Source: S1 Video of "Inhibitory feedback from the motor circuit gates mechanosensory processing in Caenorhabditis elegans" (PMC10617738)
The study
The authors track many young adult worms crawling on an agarose plate (about 30 to 40 per plate), and use a projector to shine light on individual animals according to their current behaviour. Light-gated proteins activate or inhibit chosen neurons, and the authors ask how a worm's current movement affects its response to touch signals.

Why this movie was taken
It shows the whole-plate assay. Light is delivered automatically when an individual is detected turning. The strain is not named in the caption; it is probably AML67, with the red-light-activated channel Chrimson in the six gentle-touch neurons. Numbered yellow x: tracked worm; yellow line: its track. A red disc probably marks red illumination, as in the companion videos. Inset, top left: close-up of worm 213 (green square), with green dot for head and green line for centerline. The changing green and white spots in the centre are a projected timestamp, not worms. The clip is 24 s from the middle of a 30-min recording. Scale bars 1 cm (plate), 1 mm (inset).

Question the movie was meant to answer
How do individual worms in a population move during the assay, and when and where is light delivered to them?

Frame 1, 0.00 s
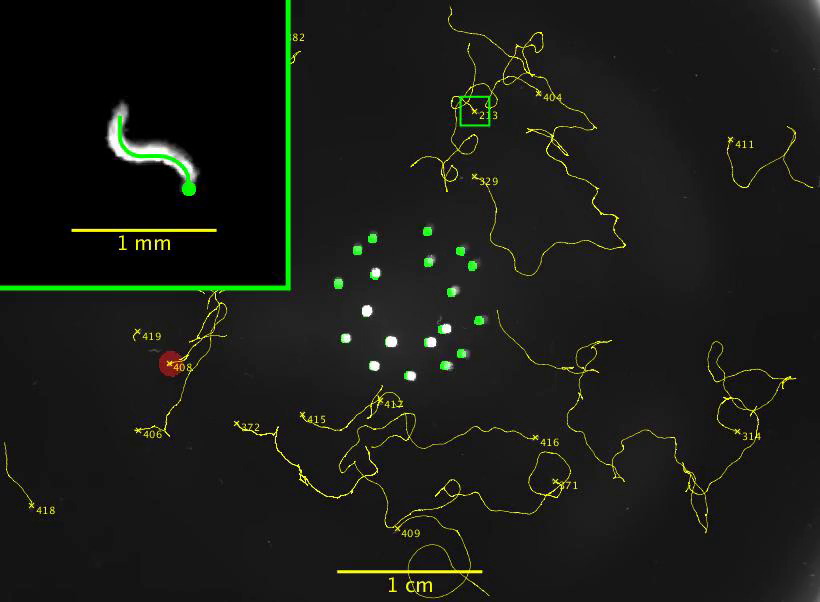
Each young adult *C. elegans* crawls by passing dorsoventral bends along its body, as ventral cord motor neurons contract body-wall muscle on one side and relax it on the other. Worms punctuate forward runs with reversals and deep turns that reorient them. Six gentle-touch neurons feed this motor circuit. In other work, the anterior cells (ALML, ALMR, AVM) promote backing up through command interneurons such as AVA and AVD, while posterior cells, mainly the PLMs, promote forward movement. If this strain is AML67, red light opens Chrimson and depolarises all six, mimicking touch without contact. The experiment asks whether a worm already turning handles that signal differently from one crawling forward.

The population is dispersed and exploring: the tracks combine long, gently curving runs, loops and sharp corners, some with doubled-back spurs that probably record reversals. Worm 213 holds a shallow S, a posture typical of crawling rather than the tight head-to-tail bend of an omega turn, though one frame cannot show its direction. Only worm 408 lies under a disc, so it has probably just been classified as turning and is receiving light, while its neighbours, including 406 and 419, remain unstimulated. Its response cannot yet be judged.

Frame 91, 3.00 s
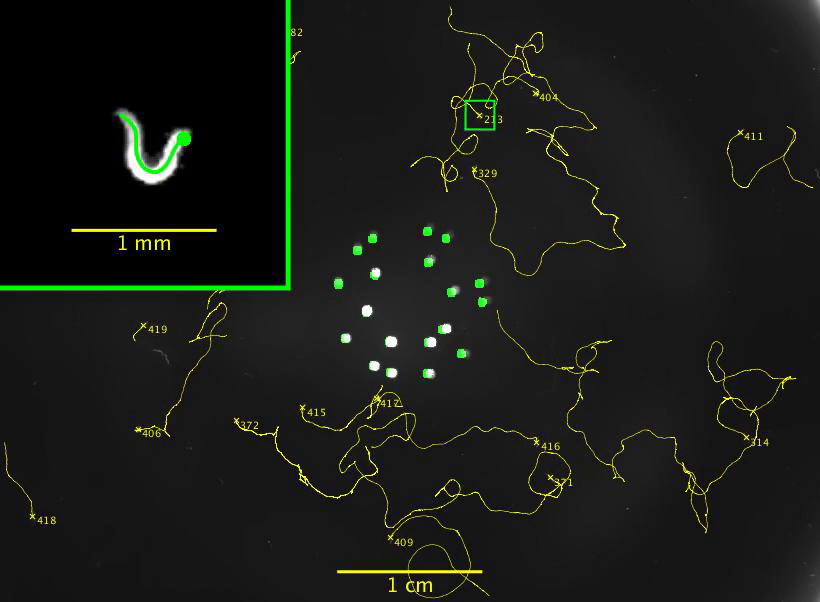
Worm 213 is crawling forward and steering: bends start at its head and pass tailward while the body advances about half a millimetre. From about 1.5 s its head swings hard to one side, and by 3 s the bend has deepened and travelled to mid-body, folding the worm into a U. Head and neck motor circuits probably biased contraction to one side, with stretch-sensitive motor neurons relaying the bend backward. No light falls on it, so the bend is probably spontaneous and had not triggered delivery.

Worm 408's light ends between 2.20 and 2.27 s while the worm is still tracked, having moved only about 0.2 mm toward a faint, untracked neighbour. Its label and track go at about 2.5 s, when one joined outline, much longer than before, appears across its last position. The two worms have therefore probably touched, and the tracker can no longer separate them. The light stopped first, so its end probably reflects the set pulse length, not lost tracking. Slow progress fits a turn or pause, but 408's posture is unresolved, so no touch response can be read. Meanwhile 411, 418, 409 and 314 travel 0.7–0.8 mm, whereas 406 hardly moves, so unstimulated worms already differ in behavioural state.

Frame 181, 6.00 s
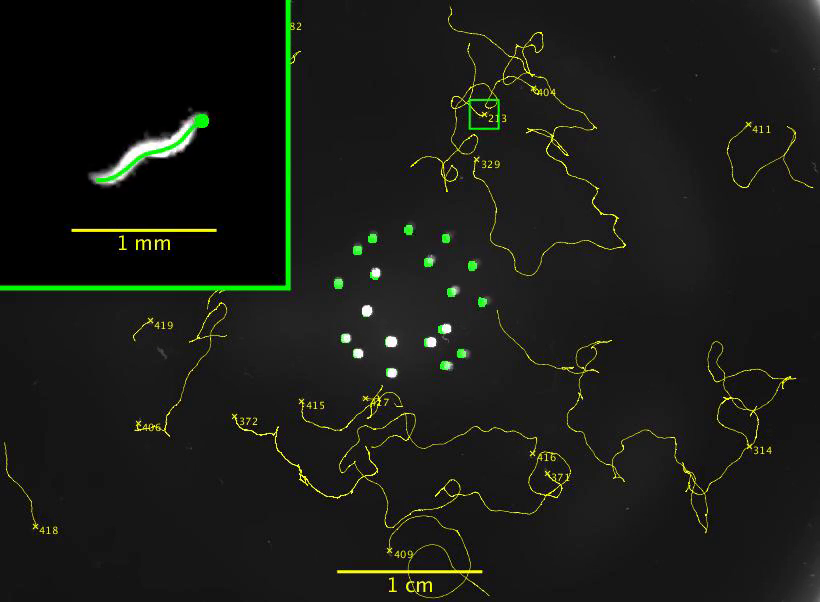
Worm 213 completes its steering bend by crawling out of it. Its head swings to the opposite side by 3.5 s, starting a counter-bend, while the deep bend from mid-body runs back and leaves through the tail by about 5 s. This head-to-tail order fits forward drive, with B-type motor neurons probably passing each bend to the segment behind, so the worm straightens along a new heading without backing up. It then holds a shallow S and stops advancing from about 5 to 6 s, a clear pause.

No worm receives visible light in this interval, so 213's recovery and pause are unlikely to be touch responses. Its U at 3 s was not too open to count as a turn: the body's length-to-width ratio fell to about 1.2, far below the published trigger of 3.5. The published 30 s minimum gap between stimuli (PMC8827482), after one delivered before the clip, is a likelier reason for the missing light. Unstimulated neighbours still differ: 409, 411 and 418 cover about 0.7–0.8 mm and 371 about 0.4 mm, while 417 quickens only near the end. The joined pair near 419 straightens partly with little displacement, so those worms remain together.

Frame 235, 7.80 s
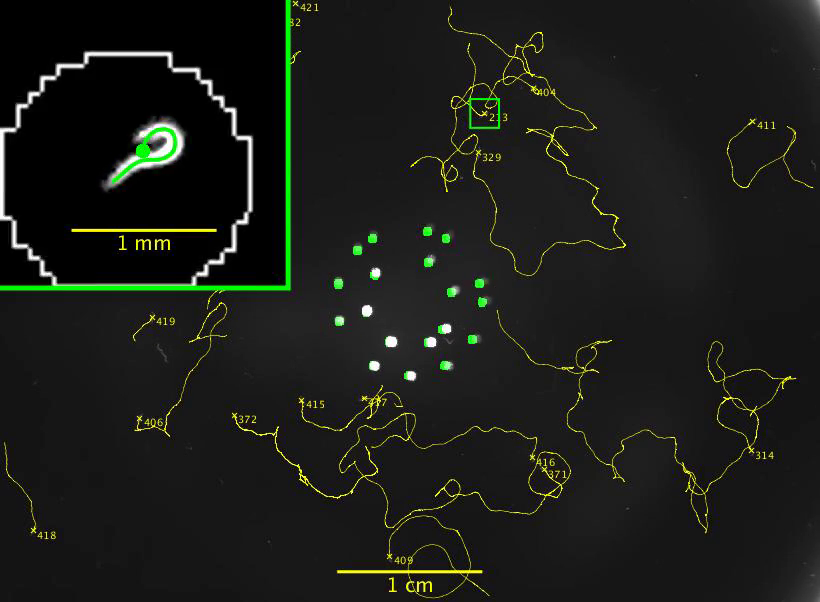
Worm 213 abandons its forward run, backs up briefly and then hooks into an omega-like turn. From about 5.9 to 6.7 s its body slides backward along itself by about 0.1 mm, peaking near 0.15 mm/s, while the tail bend deepens. The pause before 6 s was therefore the switch into a short reversal. From 6.9 s that bend slides back toward the tail, while the head hooks sharply to one side. By 7.8 s the anterior body is folded back alongside the mid-body, but the head tip stays separate from it, so the shape is a tight open hook rather than a closed loop. In other work, RIV and SMD head motor neurons drive such steep turns as a reversal ends (PMC7338056).

An outline surrounds 213 only at 7.8 s, probably marking the start of its stimulus zone. The hook came first, so it was not a touch response. The body's length-to-width ratio fell from about 4.3 at 7 s to 2.2 at 7.8 s, passing the published trigger of 3.5 at roughly 7.3–7.4 s (PMC8827482), which fits turn-triggered delivery after a processing delay. The earlier U was at least as folded, so fold depth alone does not explain why only this turn triggered. Meanwhile 329, 411 and 409 travel 0.4–0.5 mm unstimulated, while 404, 372 and 415 stay nearly still.

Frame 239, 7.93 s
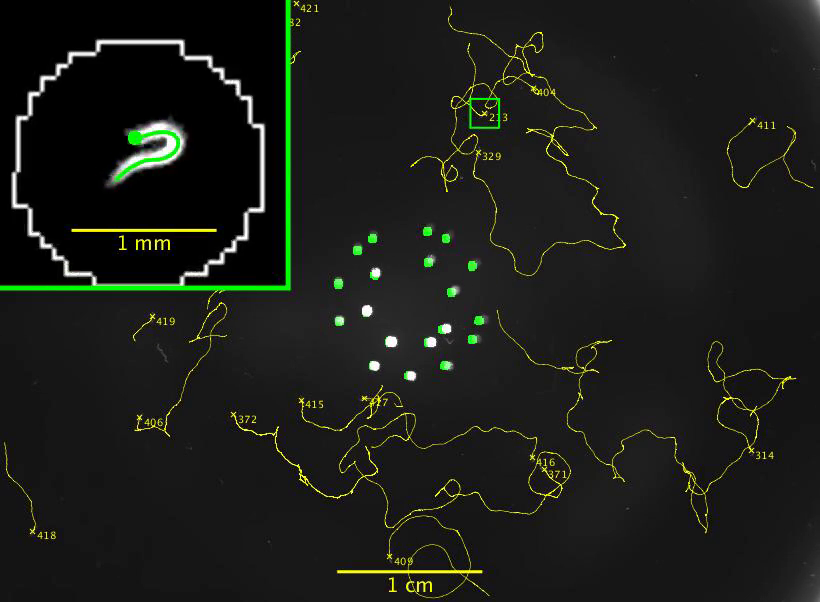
Worm 213 stays in its deep turn and the head begins to lead out of it, so the bend is still being carried through rather than interrupted. Its head end stands clear of mid-body and reaches slightly further along its new direction, roughly opposite to the fold's other limb, while the tail barely shifts. Head and neck muscle on the inside of the curve is probably still strongly contracted, with forward drive starting to push the body round the bend.

The outline now surrounds 213 more centrally, but no disc is visible on the plate, so the worm is still turning without light. The wait fits the published delay of usually under 300 ms between imaging a worm and projecting onto it (PMC8827482). Whatever the body does here belongs to the spontaneous turn, not to a touch response.

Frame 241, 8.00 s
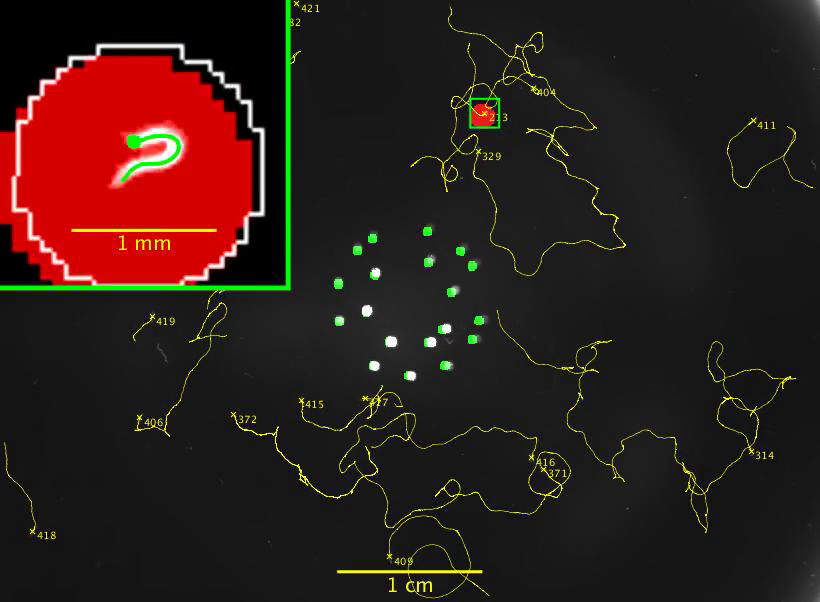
Worm 213 comes under illumination while still deep in its turn: the red disc first appears at about 7.97 s and covers the animal from head to tail. If this is AML67, Chrimson should open within milliseconds and depolarise the anterior and posterior touch neurons together, giving the motor circuit opposing signals to back up and to go forward. The worm's current motor state could help decide which wins.

No response is visible yet. The hook persists, with the head still clear of mid-body and the tail shifting by no more than frame-to-frame variation. This is expected, because a change in locomotion must pass through interneurons, motor neurons and muscle.

The disc appears roughly 0.17 s after the outline, so the head's advance noted at 7.93 s probably preceded the light and belongs to the spontaneous turn. Nearby 329 and 404 remain dark, so delivery is confined to this worm.

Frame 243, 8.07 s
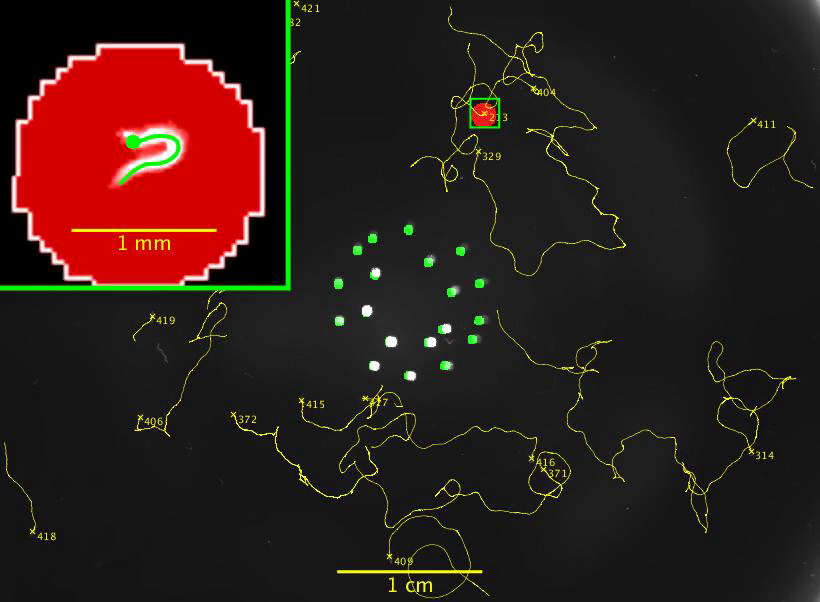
Worm 213 remains in its deep turn about 0.1 s into illumination, with no touch response yet. Its hook keeps the same curvature and its tail stays put. The head tip reaches perhaps 0.02 mm further along the new heading, too little to distinguish from frame-to-frame variation. Muscle on the inside of the bend is probably still holding the posture set by the turning circuit. If Chrimson is present, the touch neurons should already be depolarised, but a change in body movement usually takes a few tenths of a second or more to appear.

The light now matches the outline, after lying about 0.1 mm to one side at 8.00 s. It probably follows the outline with the same short lag seen at onset. Because both positions covered the whole worm, anterior and posterior touch neurons were probably exposed throughout, so the shift should not favour backing up or moving forward. Neighbours 329 and 404 still receive no light.

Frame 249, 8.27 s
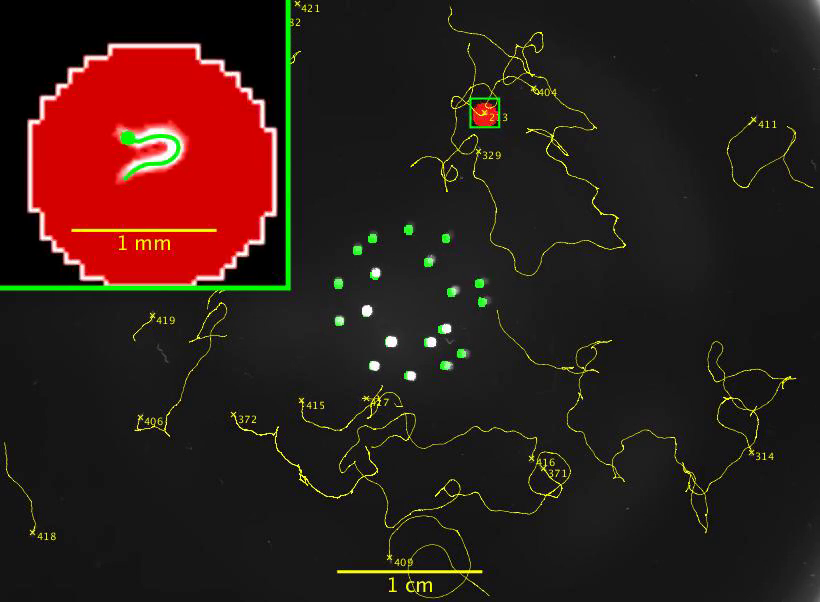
Worm 213 is now creeping forward around its turn instead of backing out of it. Its head extends about 0.05 mm further along the new heading, while its tail, almost still until now, is drawn a similar distance toward the bend. Because the tail follows as the head leads and the hook barely changes shape, the body is probably sliding through the bend, with forward drive passing contraction tailward. Inner-side muscle probably still holds the curve.

About 0.3 s into illumination, the worm shows no reversal. Forward motion alone does not show that the posterior touch neurons have won, because the head was already advancing before the light arrived. The turn may simply be running to completion, or the touch response may not yet have reached the muscles.

The light shifts with the outline after a short lag, supporting closed-loop tracking, and keeps the whole worm covered. Its neighbours remain dark.

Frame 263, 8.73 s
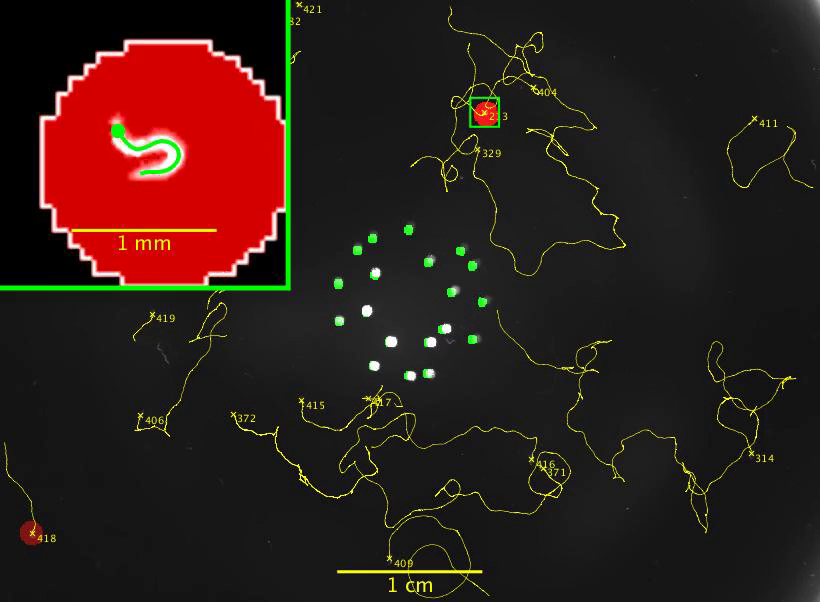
Worm 213 is leaving its turn head first. From about 8.4 s its head swings to the side opposite the deep bend, adding a counter-bend that opens the hook into an S. Meanwhile the tail is pulled about 0.1 mm toward the bend, which now lies nearer the tail end. Head motor neurons have probably switched contraction to the other side, while forward drive passes the older bend tailward.

Light has stayed on for about 0.75 s, and 213 shows no reversal. This fits touch-evoked backing being suppressed during turns, as reported for AML67 (PMC6054533), but one worm cannot show it: posterior touch input could favour forward movement, or the response could be late. In the paper's companion recording of a forward-crawling worm, reversal begins only in the last part of the light pulse.

Worm 418 is illuminated from about 8.4 s, having slowed beforehand, consistent with a turn, though its posture is unresolved. Its disc is about half as bright as 213's, matching the 40 and 80 µW/mm² doses used in the published assay (PMC8827482), so its touch neurons are probably driven less. Two worms are now stimulated independently.

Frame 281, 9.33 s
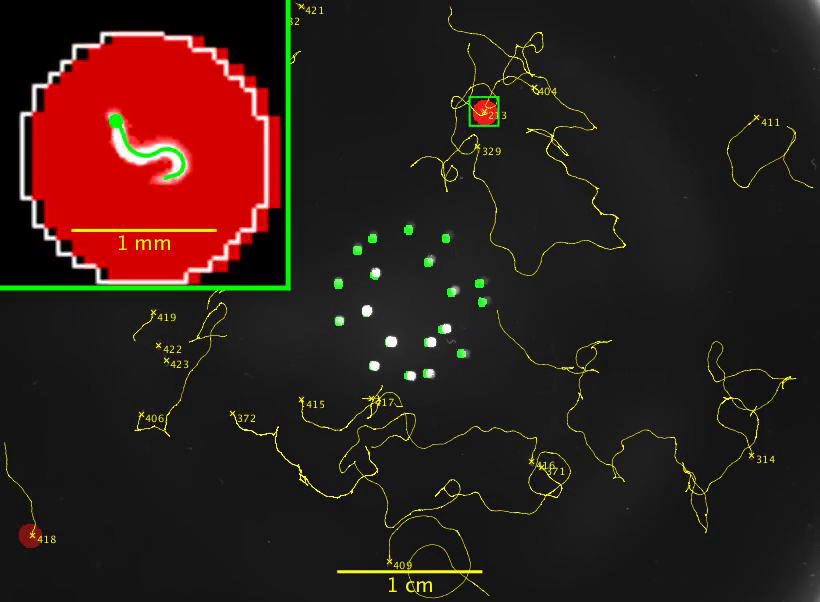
Worm 213 is still driving forward out of its turn, still without reversing about 1.35 s after light onset. Its neck straightens and its head pushes further along the new heading, while the counter-bend settles behind the neck. The tail keeps sliding into the old bend, roughly halving the limb behind it. B-type motor neurons are probably still relaying bends tailward. An early touch-evoked reversal is now less likely, but touch-driven forward movement and simple completion of the turn would look alike.

Worm 418, illuminated for about 0.9 s, shifts roughly 0.2 mm along its previous direction rather than retracing its track. Unstimulated 409 and 314 cover similar distances, so its movement need not be light-driven.

New tracks 422 and 423 appear 1.1 mm apart where the "untracked worm" lay. That object, nearly two worm lengths long, was probably two touching worms; 408 may be one, its identity lost on contact.

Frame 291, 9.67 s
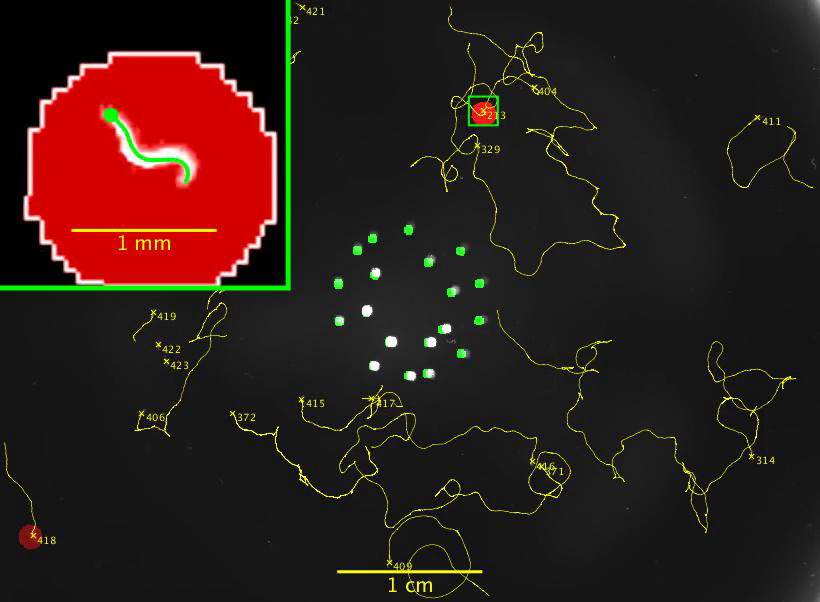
Worm 213 is leaving its turn and beginning a new crawling undulation. Its head swings back toward the side of the original deep bend, mostly by about 9.43 s, so a shallow new bend forms ahead of the counter-bend. Meanwhile the old deep bend unrolls through the tail: the last part of the body, which had been folded back beneath it, now points outward. Three alternating bends therefore lie along the body, strongest at the tail, as expected if head motor neurons have resumed side-to-side alternation while B-type motor neurons hand each bend backward.

The head advances roughly 0.1 mm, and the body slides forward along itself at nearly 0.3 mm/s, among its fastest paces so far, so straightening and travel go together. About 1.7 s into continuous light, 213 still shows no reversal. Its shape change follows the order of its earlier unstimulated exit from a bend at 3–5 s, so simple completion of the turn explains it; the faster pace could include some touch-evoked forward drive, but one worm cannot show that.

Worm 418, lit for about 1.2 s, shows no resolvable displacement or reversal in this interval.

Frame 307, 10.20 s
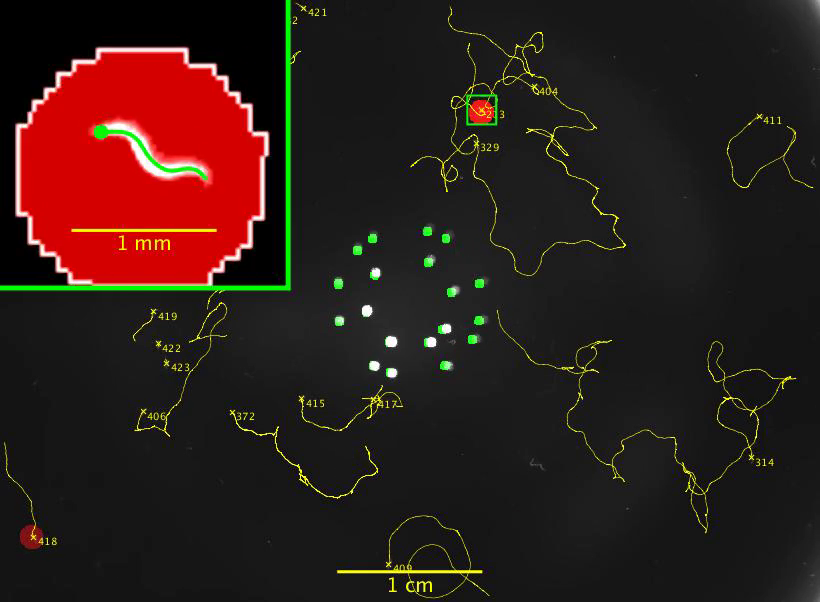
Worm 213 has resumed forward crawling, with regular undulation replacing the turn about 2.2 s into continuous light. From about 9.83 s the shallow bend behind its head deepens as the head swings further the same way. The counter-bend shifts behind mid-body, and the last of the old deep bend nearly leaves through the tail by 10.10 s. The head advances roughly 0.2 mm, keeping the pace of nearly 0.3 mm/s along the body that it reached while leaving the bend, so bends passed tailward, probably by B-type motor neurons, yield steady travel. If Chrimson is present, touch-neuron drive has not interrupted this rhythm, though posterior input could still be adding to it.

Worm 418, lit for about 1.8 s, creeps some 0.1 mm without visible backing. Unlit 417, by contrast, is still retracing its own path, some 0.7 mm since about 7.5 s, so worms also change direction without visible light.

Neighbours 416 and 371 lose their tracks together at about 9.8 s, and one joined shape, longer than a single worm, lies where they met. They probably touched, which supports the same explanation for 408's lost identity.

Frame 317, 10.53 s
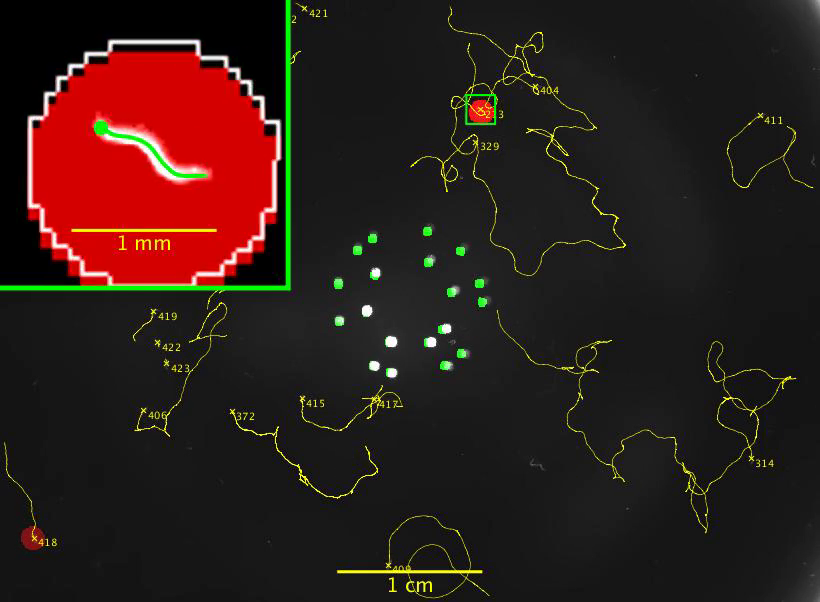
Worm 213 continues its forward undulation about 2.5 s into continuous light, as its head motor circuit switches sides again. By 10.37 s the head tip lifts away from the bend behind the neck, and by 10.53 s it has started a new shallow counter-bend. Meanwhile the two older bends slide tailward and the last curl at the tail tip flattens, so the old deep bend has now left the body. The previous switch was at about 9.3–9.4 s, so each half-cycle lasts roughly 1.1 s, within the usual range for crawling on agar.

The worm advances only about 0.05 mm, a brief easing of pace as the head switches, with no backing. Sustained touch-neuron drive, if Chrimson is present, has neither reversed the wave nor visibly quickened it. That leaves ordinary forward crawling as a sufficient explanation.

Worm 418, lit for about 2.1 s, creeps roughly 0.1 mm further without retracing its track. Unlit 329 moves about as far, so this gives no evidence of a light response.

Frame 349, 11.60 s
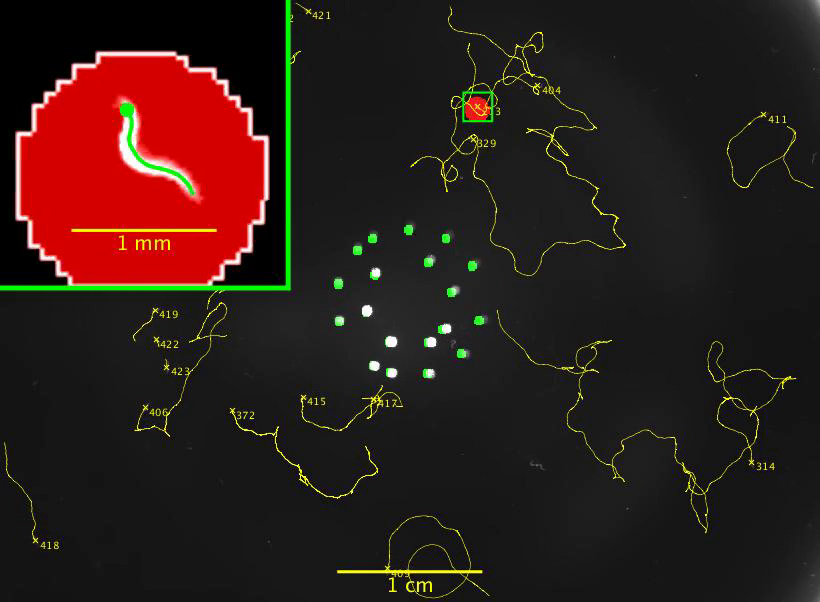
Worm 213 keeps crawling forward and steers by biasing one undulation. Its head swings hard to one side, the neck bend is deepest at about 11.1–11.2 s, and by 11.4 s the head is swinging back while that bend moves toward mid-body. The old tail bend leaves and the tail curves the other way. The switch comes about 1 s after the last one, so the head rhythm is unchanged, but the deeper bend rotates the body axis about 25° and the worm advances roughly 0.35 mm. Asymmetric head and neck contraction probably causes this, as in the unlit steering at 1.5–3 s. After about 3.6 s of light, touch-neuron drive, if present, has still produced no reversal.

Worm 418's light goes off at about 11.3 s, after about 3 s. Through the whole pulse it travelled some 0.6 mm along its previous direction, about 0.2 mm/s, the same pace as before the light. Touch-neuron drive, if present, therefore neither reversed nor clearly sped it. Worm 213's light is already longer and about twice as bright, so the two exposures cannot be compared directly.

